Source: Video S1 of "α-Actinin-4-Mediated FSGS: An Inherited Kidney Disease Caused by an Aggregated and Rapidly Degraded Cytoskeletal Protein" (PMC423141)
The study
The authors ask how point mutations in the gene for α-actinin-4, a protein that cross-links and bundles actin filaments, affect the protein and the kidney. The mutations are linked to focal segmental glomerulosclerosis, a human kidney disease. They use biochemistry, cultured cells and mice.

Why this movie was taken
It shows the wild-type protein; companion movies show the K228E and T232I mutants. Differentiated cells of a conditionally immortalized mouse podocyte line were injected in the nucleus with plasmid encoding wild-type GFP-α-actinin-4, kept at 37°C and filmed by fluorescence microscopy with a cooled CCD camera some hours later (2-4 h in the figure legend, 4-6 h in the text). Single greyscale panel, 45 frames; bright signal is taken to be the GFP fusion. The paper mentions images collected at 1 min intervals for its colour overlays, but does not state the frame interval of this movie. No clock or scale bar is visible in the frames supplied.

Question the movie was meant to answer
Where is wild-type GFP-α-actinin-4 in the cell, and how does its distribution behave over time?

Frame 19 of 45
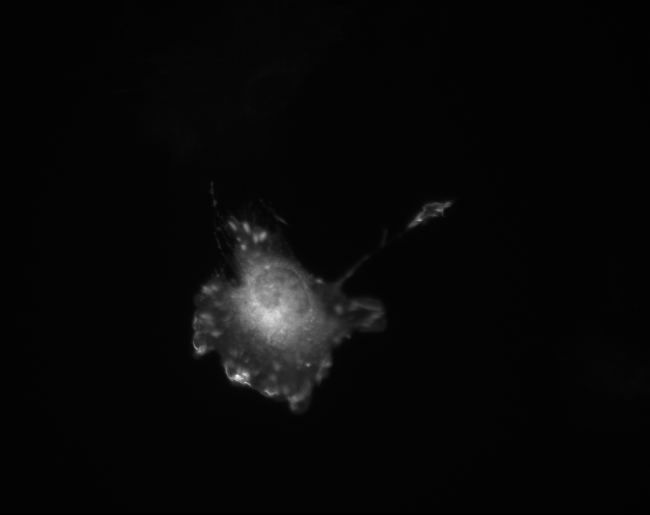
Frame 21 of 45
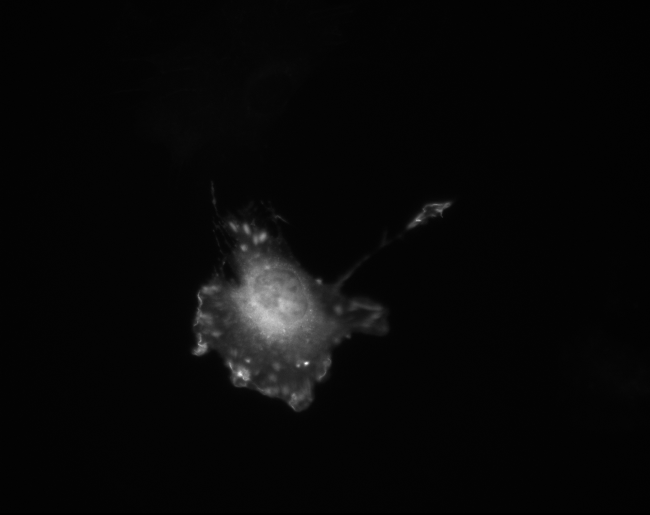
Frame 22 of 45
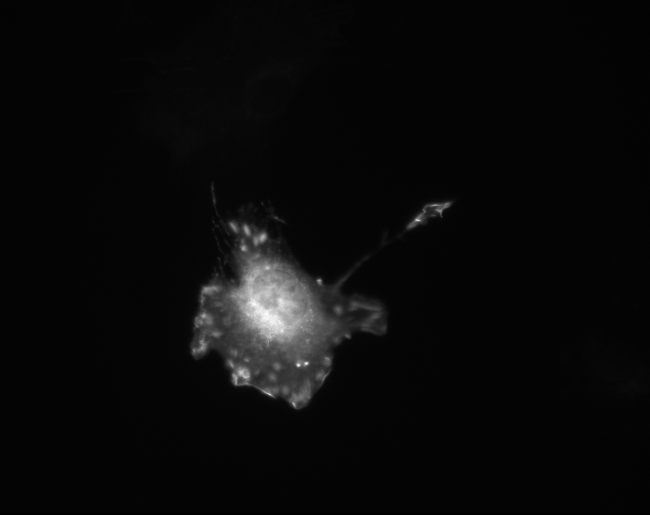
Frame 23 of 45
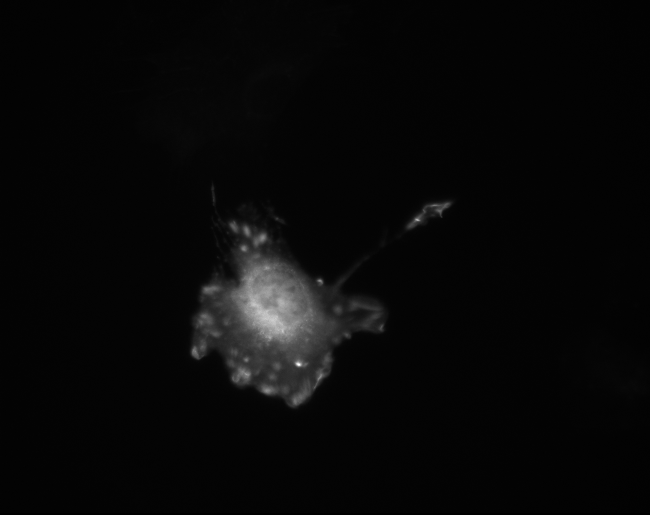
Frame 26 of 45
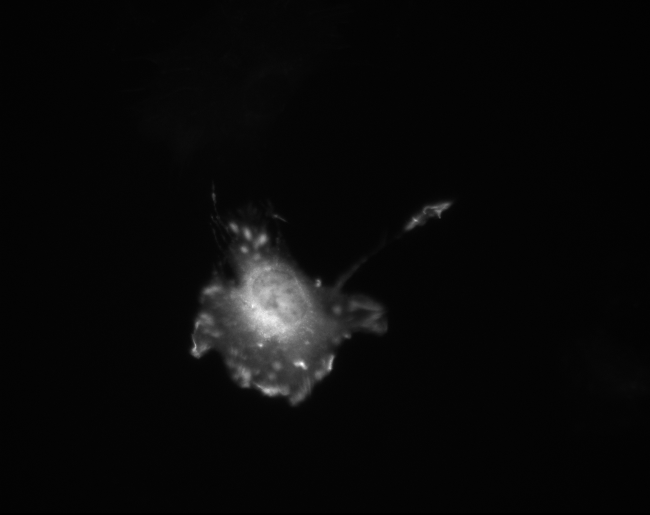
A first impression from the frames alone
One small zone repeatedly recruits α-actinin-4 in separate flares. Seen: a spot rises at frames 19-21 and dims as a close neighbour takes over at 22-24. The signal elongates and bends (26), then splits and fades (27-29). After refocus, spots flare in nearly the same zone at 32-34 and 37-41, then a thin streak and a small point follow at 42-45. Nearby patches stay put, so whole-cell drift does not explain the recurrence. Established: α-actinin-4 binds actin reversibly, and podocytes can form podosome-like actin structures. Inference: a persistent nucleation site, an excitable actin centre, or actin on successive vesicles could keep firing here. The notes report the recurrence. Still unexplained are the repeated round-to-elongated-to-fragmented sequence and the alternation between two closely spaced sites.

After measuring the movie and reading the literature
One creeping α-actinin-4 speck, not repeated firing
In one mouse podocyte expressing fluorescent α-actinin-4, a small bright speck near the lower edge was followed through most of the second half of the movie as it crept sideways and varied in brightness, but other specks in the same cell varied as much, so the place is not shown to be special.

The first reader proposed that one small zone of the lamella fires repeatedly. Bright spots do recur there, but the tests speak against a special firing site. In one wild-type cell, one spot (A) appears at frame 18, drifts about 9 pixels and is followed to frame 45; a second (B) flares next to it at frames 21-28. When both are bright they look like one bent body and when B fades they look like a split, so no breaking structure is required. The identity of A through frames 23-26 is inferred because the two overlap.

The measurements against repetition come first. A's brightness varies 2.2-fold in steady focus (coefficient of variation 0.25), but 19 of 55 other spots in the same frames vary as much or more, including 7 of 32 bright ones. Clustering of flares ranges from p=0.0165 to p=0.32 with the detection threshold, and several events are pieces of the same track. Hand-over between the two spots occurred once. Similar brief flares occurred at four other places. Per-frame contrast stretching and a focus jump at frame 31 distort the raw view; after normalisation changes remain, but peak brightness is partly tied to spot width (correlation -0.51), so vertical motion may contribute.

What the speck is was not tested. An actin-coated vesicle is a guess. In three of four frame comparisons it blurred less than adhesion-plane puncta when focus was lost, but in the fourth it did not. Podosome-like cores, a protein cluster or ordinary variation remain open. No membrane, fluid or F-actin marker, z-stack or second wild-type cell is available.

Neither of two mutant movies showed a comparable strong pulse, but that detector misses persistent specks such as A, the cells differ in signal, and the genotype labels appear reversed between Figure 2A and the video captions. I make no mutant claim.

The paper reports wild type as more dynamic in general. Figure 2, Methods and the passages read do not describe this speck. The nearest opened work is repeated actin flashing on phagosomes (PMC2920849), then crosslinker coats on macropinosomes (PMC8590015) and podosome oscillation (PMC10202956). What is left is one unreplicated speck of α-actinin-4 in one podocyte, of low interest. A z-stack movie with a fluid tracer would decide: if the summed signal is constant there is no flicker, and if no compartment lies beneath, the vesicle reading fails.

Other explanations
1. Ordinary intensity variation, axial motion or focus effects on a persistent actin speck or small fusion-protein cluster (about 25%). For: CV shared with 19 of 55 controls; peak-width correlation -0.51; focus drift. Against: summed flux also varies (9.2 to 20.6; CV 0.24 against control median 0.20).
2. Podosome-like core (about 15%). For: small, round, and podosomes oscillate (PMC10202956). Against: isolated, drifting, no ring, 3 of 4 blur comparisons place it off the adhesion plane.
3. Fixed nucleation or excitable centre, the first reader's view (about 10%). For: tracks fall close together, lowest p 0.0165. Against: persistence between peaks, drift, other flare locations, p up to 0.32.
4. Chance neighbours in a cell with many brief flares (about 10%). For: p 0.02-0.32. Against: A is continuous from 27 to 45. It remains likely for B beside A.
5. Remnant of the fading adhesion near (302,364), a few pixels from B (about 5%); untested.

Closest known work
Nearest opened: PMC2920849, repeated actin 'flashes' on persistent phagosomes in macrophages; it also cites earlier epithelial-phagosome (Yam and Theriot 2004) and bead-phagosome (Liebl and Griffiths 2009) work, which I did not open. Same: recurring actin-associated brightness on one body. Differs: identified phagosomes, actin-GFP or Lifeact, many events counted.
PMC8590015 (opened): a transient actin and filamin A coat on new macropinosomes. Differs: single pulse typical, other crosslinker, other cells.
PMC10202956 (opened): podosome core actin oscillates. Differs: immune-cell clusters.
PMC3144672 (opened): α-actinin-4 on stress fibres, adhesions and cortex in cultured podocytes; passages returned do not describe flickering specks.
Others seen as search abstracts only. Left as possibly new: only that one podocyte speck carrying wild-type GFP-α-actinin-4 varied in brightness while drifting. No mechanism or site property is left as new.

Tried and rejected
First crops missed the cell. Raw brightness rejected: per-frame stretch. Registration to frame 1 wandered with focus; sequential band-passed registration used. The first detector was swamped by focus jumps in S2 and S3; its local replacement found the visible S1 flares at (229,331), (238,359), (301,367) and (260,350), but did not list spot A's own peaks, because A stays bright on both sides of them, and cannot test frames 1-5 or 41-45. Its zero in S2 therefore does not exclude A-like persistent specks there. B's fit outside 21-28 sits on the old patch or the width limit and was not used. My earlier claim that A's flicker stood out was dropped after the control-spot test, and the depth argument was weakened by the fourth frame pair.

